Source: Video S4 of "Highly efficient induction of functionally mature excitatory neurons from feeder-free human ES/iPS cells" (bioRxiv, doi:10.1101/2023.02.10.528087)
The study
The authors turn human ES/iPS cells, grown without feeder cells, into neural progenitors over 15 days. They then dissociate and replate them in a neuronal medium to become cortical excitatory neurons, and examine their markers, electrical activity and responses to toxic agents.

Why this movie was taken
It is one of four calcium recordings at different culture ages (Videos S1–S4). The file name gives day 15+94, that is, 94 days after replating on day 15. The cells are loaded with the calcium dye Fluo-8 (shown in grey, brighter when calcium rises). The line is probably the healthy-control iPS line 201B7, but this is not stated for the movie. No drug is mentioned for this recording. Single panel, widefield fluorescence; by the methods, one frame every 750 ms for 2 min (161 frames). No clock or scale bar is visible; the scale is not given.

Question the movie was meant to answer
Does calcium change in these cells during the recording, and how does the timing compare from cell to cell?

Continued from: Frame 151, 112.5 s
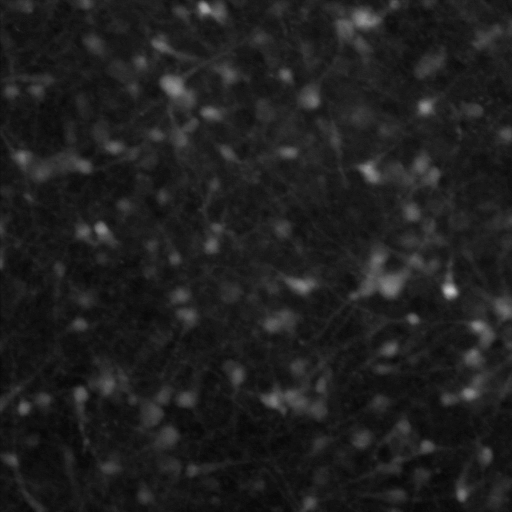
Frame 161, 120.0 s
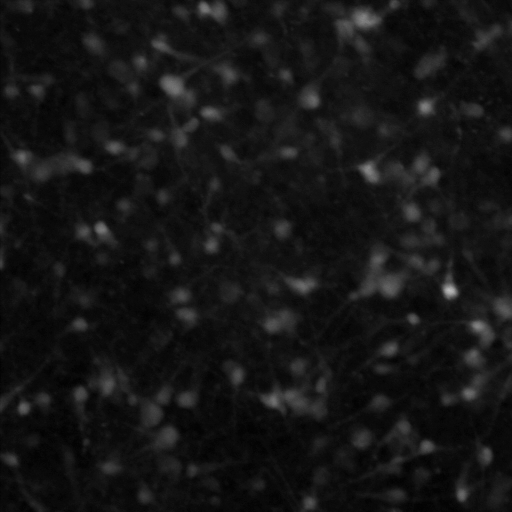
The network's eleventh burst ends and its neurons clear calcium until filming stops, 7.5 s after onset. Fluo-8 signal in the neurite mesh falls most by about 114.8 s, then slowly; the curved process at the lower left corner and the slender one in the upper middle fade with it. The small round cell body in the upper middle and the lower-left one with its descending process decline again, so they behave like regular participants. The large cell's clump dims more gradually. The brightest pear-shaped neuron shows no burst of its own, but has lost about a quarter of its signal over the recording, far more than the typical cell body. Its dye or resting calcium is probably falling slowly.

Calcium therefore does change, in eleven network-wide rises, mostly 8 to 10 s apart with one pause after the long fourth burst, after which bursts restarted small and regrew. Timing is shared to within about a frame in the neurites, but cell bodies join unevenly: about four in ten rise beyond their surroundings in ordinary bursts. Recurrent excitation followed by synaptic and membrane recovery is the likely mechanism. Testing it would need glutamate-receptor or sodium-channel blockers, and faster imaging would be needed to find where each burst starts.

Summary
This dense network of human neurons repeatedly fired together, then rested while calcium was cleared. At 0.0 s many cells were bright and then faded, probably on the tail of an earlier burst of ordinary size. Eleven network-wide Fluo-8 rises followed, beginning near 10.5, 19.5, 27.8, 36.0, 54.8, 65.2, 75.0, 84.8, 93.0, 102.8 and 112.5 s. Apart from one gap of 18.75 s, they were 8.25 to 10.5 s apart. The fourth was twice as large as those before it, climbed until 39.0 to 39.8 s and preceded the long gap. The fifth was only about 40% as strong as the first three, and bursts regrew to nearly full size by the tenth.

Each rise was proportionally strongest in the neurite mesh. Apart from the long fourth, each took one or two frames and fell over several seconds. Calcium probably enters through voltage-gated channels during bursts of spikes that spread by recurrent excitatory synapses. In other human stem-cell-derived cortical networks, AMPA- or NMDA-receptor blockers abolish synchronous calcium transients [PMC4582178]. Synaptic depletion and potassium currents probably end each burst, and recovery sets the wait; models show that either can do so [PMC4570815, PMC5808224]. Pumps and exchangers then lower calcium. No blocker was used here, so this mechanism is inferred. By 120.0 s the network was quiet again.

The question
Calcium clearly changes, and timing is shared: neurites across the field and the large cell beside the brightest neuron start rising within the same frame, and no travelling front is resolved. No cell body was found with a sharp rise of its own between bursts. In the companion recordings at 7, 21 and 36 days, by contrast, calcium changes in single cells and no such network-wide burst appears. One film per age cannot prove a developmental course.

The cell-to-cell answer is uneven. In ordinary bursts about four in ten cell bodies, such as the small round one in the upper middle, rise beyond the glow around them; in the long burst nearly six in ten do, most peaking about one frame after the neurites. The others brighten only as much as their surroundings, so out-of-focus neurite light could explain their rise. Delays below 750 ms and starting cells remain unresolved.

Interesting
First, the longest burst preceded the longest pause, and the next bursts restarted small and regrew over about 50 s. Ignition may need only a short recovery, while burst strength follows a slower one, perhaps refilling of reserve vesicles. Confidence is moderate that strength recovered gradually, low for the cause: it happened once. Longer recordings could relate burst size to the next interval and the next burst's strength, with and without calcium-activated potassium channel blockers.

Second, neurites report bursts better than most somata, and the long burst drew in cell bodies that ordinary bursts left unmoved. Brief bursts may load thin processes but barely raise somatic calcium, or those cells may fire only under strong drive. Confidence is moderate, because overlapping layers blur. Confocal imaging with sparse, targeted calcium indicators and patch recording would test it.

Third, some bright cells show no burst of their own. The brightest pear-shaped neuron also lost about a quarter of its signal over two minutes, while the typical cell body lost about 5%, so uniform bleaching does not explain it. Such cells could be weakly connected, immature, glial or unhealthy and leaking dye. Confidence in their identity is low. Staining the same field afterwards for neuronal, glial and cell-death markers would help separate these.

